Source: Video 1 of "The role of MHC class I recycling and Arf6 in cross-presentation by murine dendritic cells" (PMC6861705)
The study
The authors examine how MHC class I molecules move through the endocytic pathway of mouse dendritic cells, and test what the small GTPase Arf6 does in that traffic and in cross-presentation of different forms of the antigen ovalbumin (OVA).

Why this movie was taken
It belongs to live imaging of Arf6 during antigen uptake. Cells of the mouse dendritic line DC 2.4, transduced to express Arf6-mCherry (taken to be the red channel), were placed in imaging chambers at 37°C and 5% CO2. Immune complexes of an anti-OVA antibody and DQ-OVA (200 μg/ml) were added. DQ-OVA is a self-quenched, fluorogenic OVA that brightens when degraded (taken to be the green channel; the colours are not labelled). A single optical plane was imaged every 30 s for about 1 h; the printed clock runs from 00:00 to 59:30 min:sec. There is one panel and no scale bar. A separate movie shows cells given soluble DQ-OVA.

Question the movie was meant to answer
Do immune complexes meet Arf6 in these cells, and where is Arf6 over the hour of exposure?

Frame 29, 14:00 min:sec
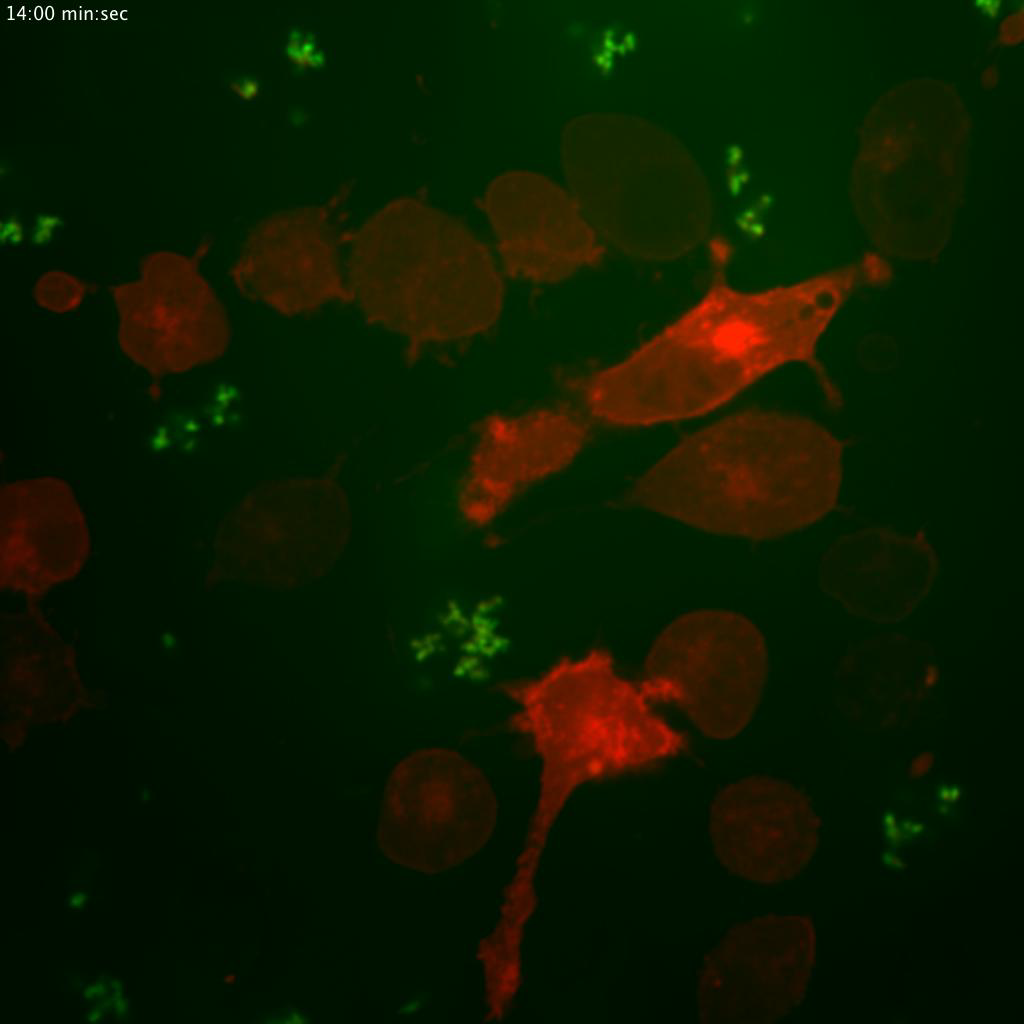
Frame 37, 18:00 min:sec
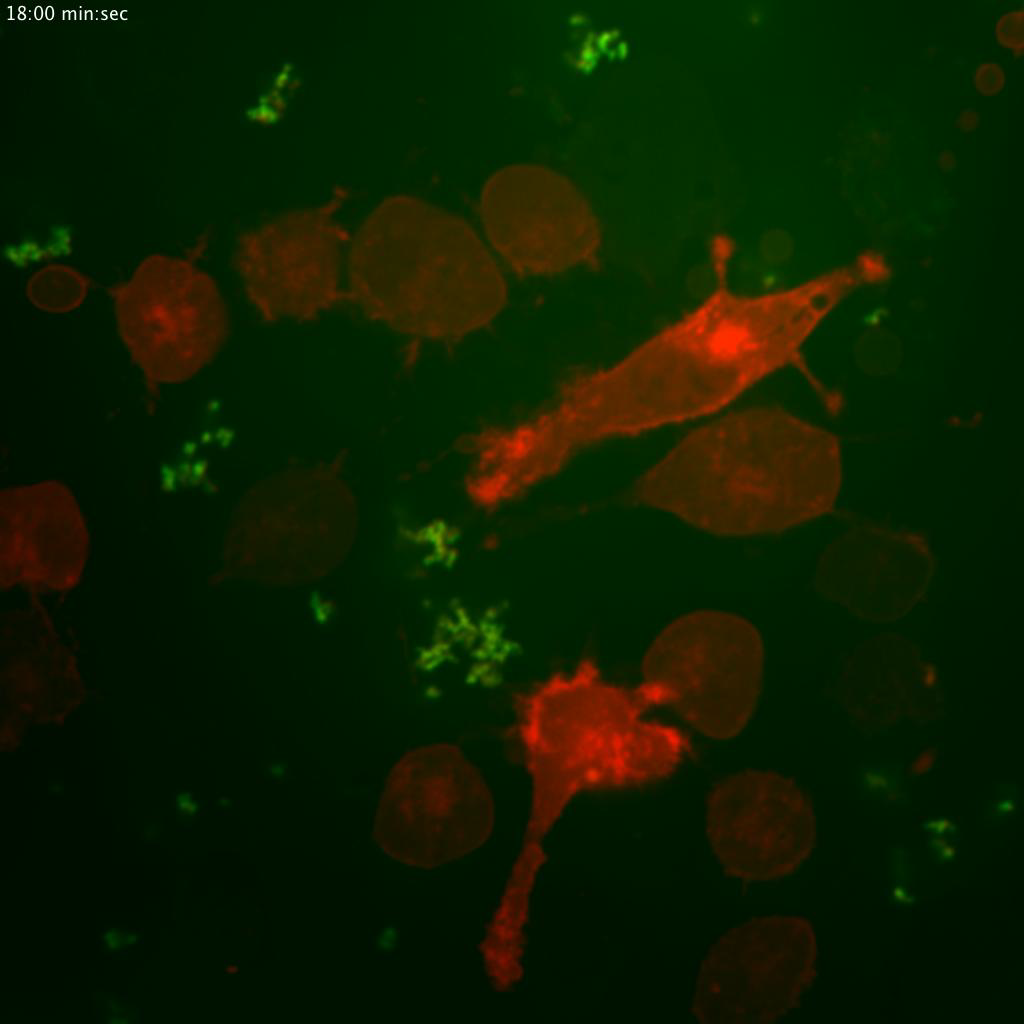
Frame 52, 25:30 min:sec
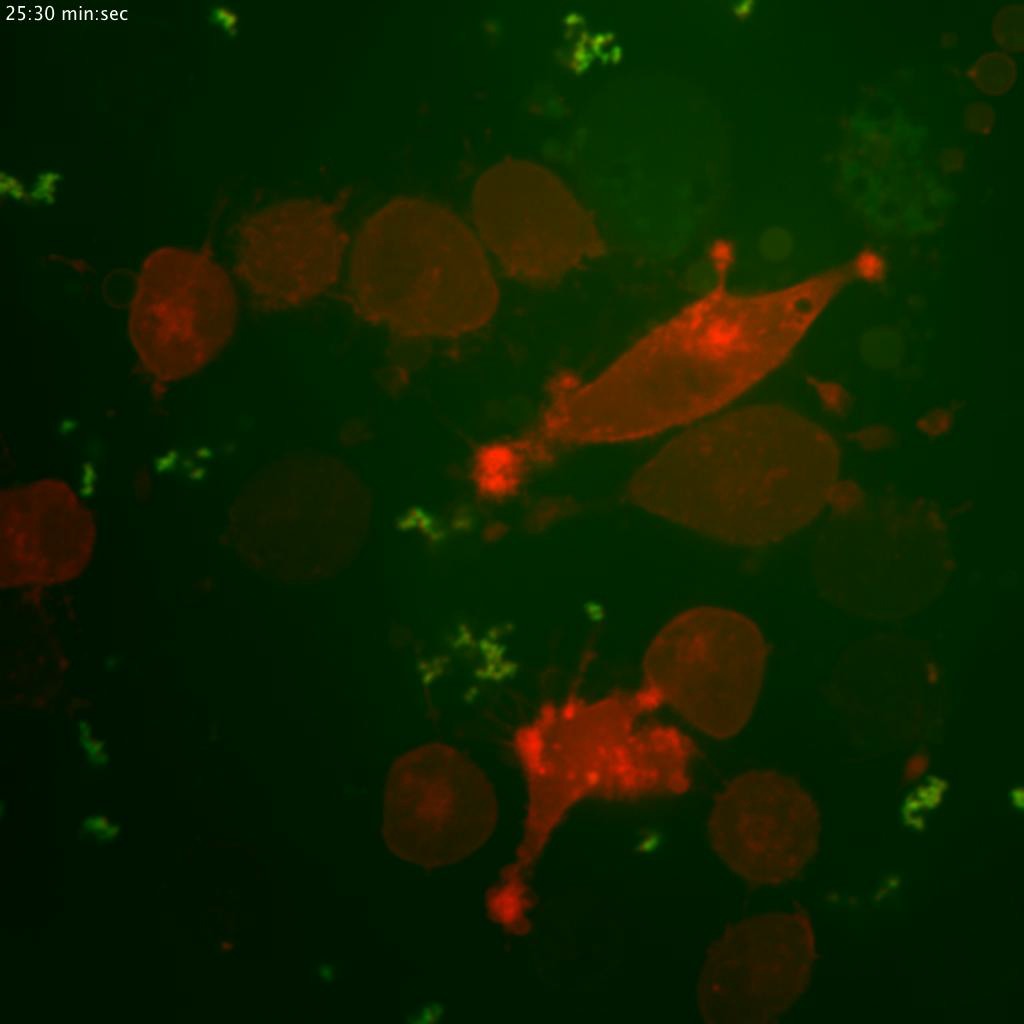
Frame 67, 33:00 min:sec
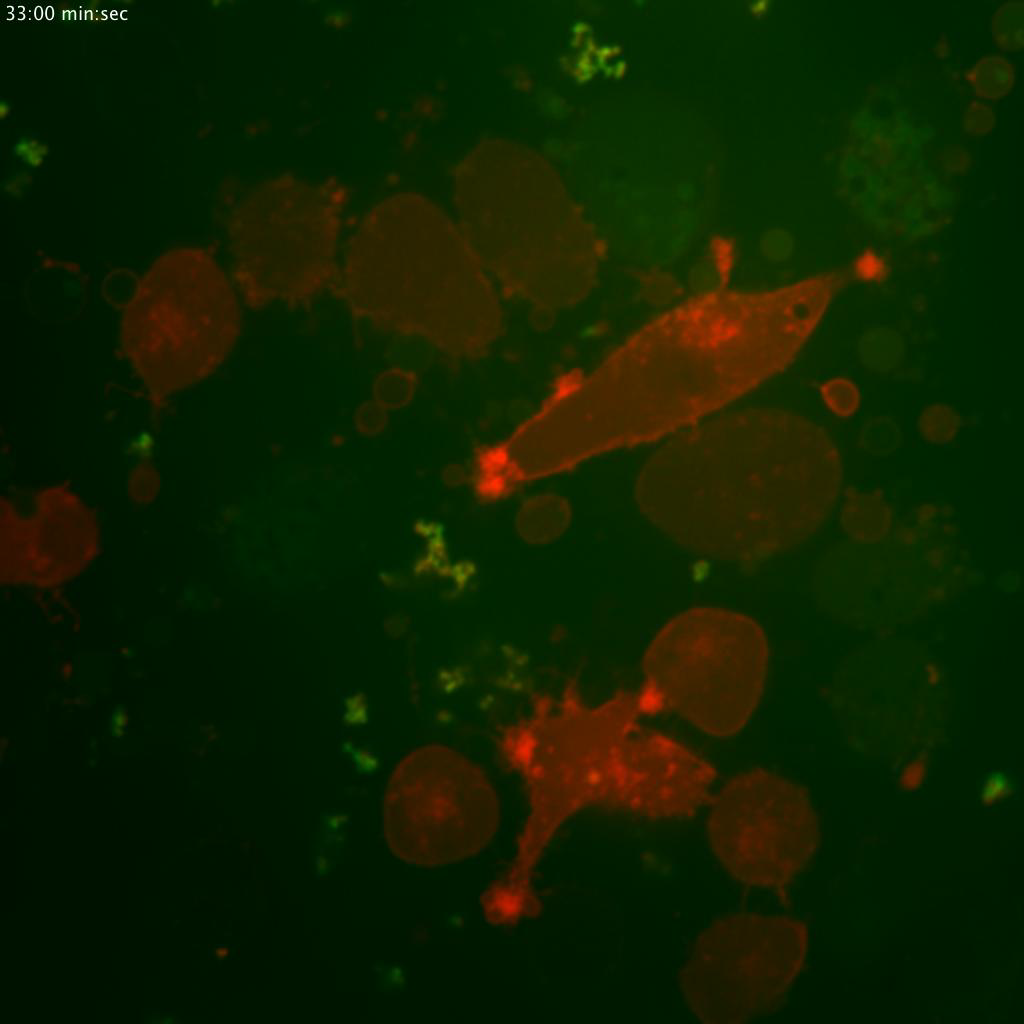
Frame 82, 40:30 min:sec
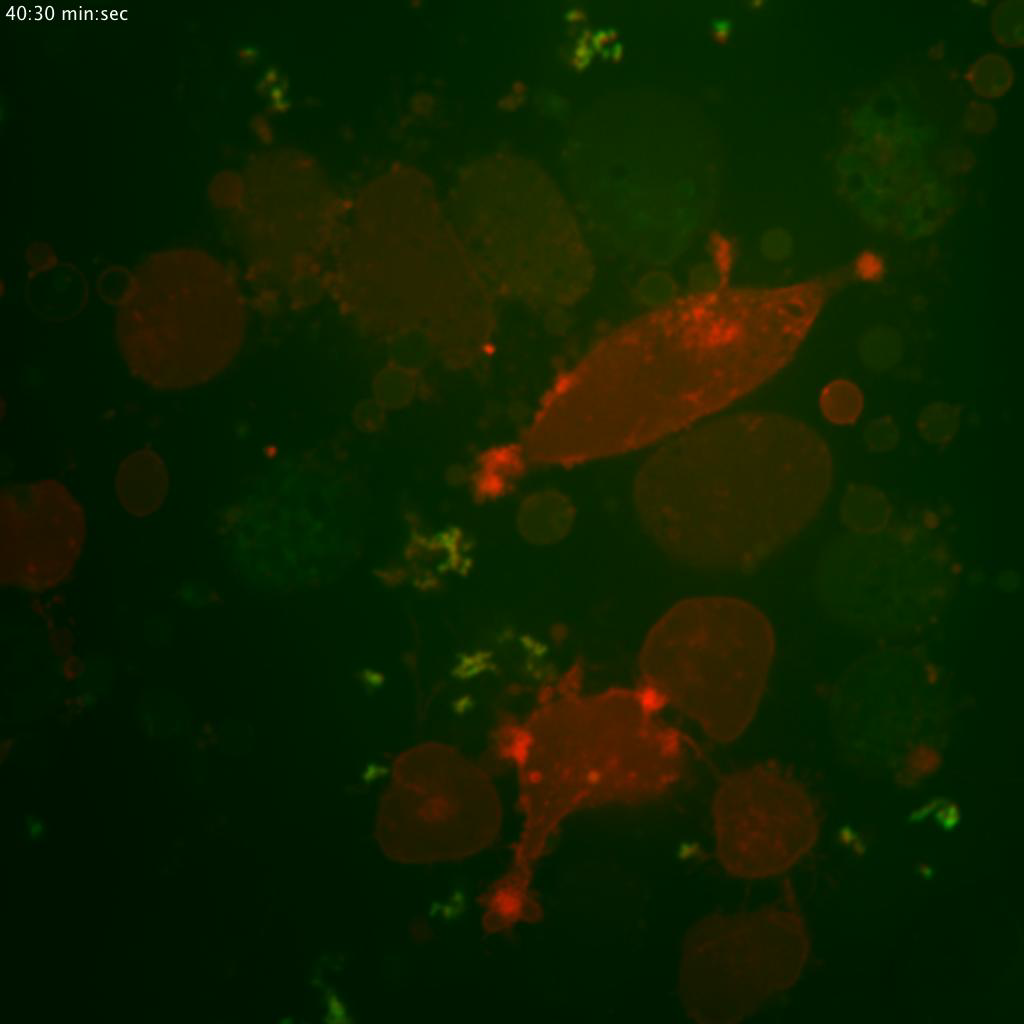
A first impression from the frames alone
Cell failure seems to travel across the field in spatial order. Seen: the first cells to lose Arf6-mCherry and fill with DQ-OVA signal lie together beyond the highly expressing cell. The row then fills from its nearest cell toward the leftmost one. The spiky cell's neighbours change last, between about 48:00 and 54:00. The medium haze is also strongest at the early-failing corner. Inference: either neighbours pass on a death signal, as known for ferroptosis-like waves or danger signals from lysed cells, or cells follow a gradient of light, focus or added reagent. The exceptions (the separate faint cell, and bright cells surviving in the middle) make a simple front uncertain.

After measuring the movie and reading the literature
Immune cells burst in rough spatial order
In this single one-hour recording, all 19 mouse dendritic cells that could be timed became leaky, roughly from the top right to the bottom, but the order fits a gradient of light or added material plus differences between cells at least as well as death passed between neighbours.

What cannot be tested comes first: this field has no dead-cell dye, no light control and no complex-free control, and the order comes from one field. Cause and mode of death are therefore open.

What is seen is plain. Green medium enters 19 of 19 timed cells within the hour. Cells viewed closely swell, bleb, lose red and often change outline suddenly. The top-right pair goes first, at 18-19 min. Most other faint cells follow at 30-37, the row at 37-51, the two very bright cells near 50, and the spiky cell's neighbours at about 50-59. The first reader's outline holds with two corrections: the row is not in strict order, and the bright cells also fill.

The order is a loose trend. In 119 of 171 pairs, the cell nearer the haze maximum fails first. Distance and red level each predict time given the other (0.67 and 0.67). Distance alone is not significant without the first pair (0.33, p 0.19), and a plane barely predicts a left-out cell (R2 0.04).

Does death pass between cells? Some results lean that way: neighbours differ by 9.2 rather than 13.8 min (p 0.029), and the next to die was the survivor nearest a dead cell in 5 of 16 steps, against 2.4 by chance (p 0.075). Others lean against: no neighbour coupling remains after a plane (Moran -0.11), close cells show the slowest apparent speeds, and some close pairs die 10-20 min apart. A plane could absorb a true front, so transmission is not excluded.

A shared gradient is my preferred reading, at about 60%. Haze enters from the top at 10-13 min, just before the first deaths. Haze and the early illumination-like profile predict time given red, but neither adds to distance, and distance does not survive illumination (0.34, p 0.16). Haze, light and distance are almost one variable here. Early deaths in weak haze show that cell state matters too.

Videos 2, 3 and 6, two fields, show no mass death, though their green display is clipped. Complexes alone are thus not sufficient.

In the passages and figures examined, including Fig 9, the paper does not report the death. It cites Videos 1-5 for Arf6 moving to the surface; in Video 1 that change accompanies dying. The nearest known result is the ferroptotic wave, with ROS probes and inhibitors lacking here. Repeating several fields with a death dye, low light and no complexes would decide.

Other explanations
1. Transmitted death (ferroptosis-like wave or factors from lysed cells), about 20%. For: nearest-neighbour time gap 9.2 vs 13.8 min by chance, p 0.029; Moran after red 0.31, p 0.026. The next cell to die was the survivor nearest a dead cell in 5 of 16 steps, chance 2.4, p 0.075, suggestive only. Rates from A/B of 1.2-9.2 um/min (0.206 um/px is inferred) span the published 5.5 um/min. Distance retains 0.53, p 0.036, given red and haze if M, O and S are dropped, but 0.41, p 0.08, in all 19. Against: no constant speed; close cells F and K are slowest (1.2-1.5) while C, E, R are 7.5-9.2; no coupling after a plane; close pairs differ by up to 10-20 min (A-F 19.6, Q-R 16.2, J-K 10.4). A plane could itself absorb a true front, so this is not excluded. 
2. Mainly cell state (Arf6-mCherry level, thickness, health), about 15%. For: faint median 31.8, brighter 49.9 min; red given distance 0.67. Against: position counts within both classes; unlabelled S and faint P are late; red may only mark thin or out-of-plane cells. 
3. Optical artefact (focus, bleaching, display), about 5%. For: red falls in many cells after 20-25 min and faint red drops below black. Against: shape bursts, and green rising inside bodies while nearby background is flat or falling.

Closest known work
Nearest: PMC11639682 (opened, passages): ferroptotic trigger waves at about 5.5 um/min in erastin-treated RPE cells, started by blue light, crossing gaps of 35-118 um. Same: spatially coupled rupture, similar scale of speed. Differs: constant speed over mm, shown with ROS probes and inhibitors; not dendritic cells. 
PMC11947162 (opened, passages): ferroptosis spreads across adjacent membranes by contact and distance. Differs: here isolated cells die early and close pairs often die far apart. 
PMC10657445 (opened, passages): swelling triggers NINJ1 in necrosis. Same swelling before permeability; no spatial order in passages read. 
PMC11567556 (opened, passages): phototoxic signs include blebbing, vacuoles and death. Other cells; no spatial order found. 
PMC10987646: search result only. 
Left as new: only that this published movie records near-total lysis with a rough order; no new mechanism.

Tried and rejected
Strict row sequence: H before G. Constant-speed front: scattered speeds; plane leave-one-out R2 0.04. Bright cells surviving: K and L fill. Distance from field centre: rho 0.03. Separating distance, illumination and haze: failed by script error, rerun in a check, and not separable. The earlier mCherry drop tracks green entry (rho 0.96, 16 cells) and distance (0.57, p 0.020), but not distance significantly without A, B, D, E (0.37, p 0.20). Searches on complex-induced dendritic cell lysis, Arf6 and necrosis, and DC 2.4 death gave no direct match.

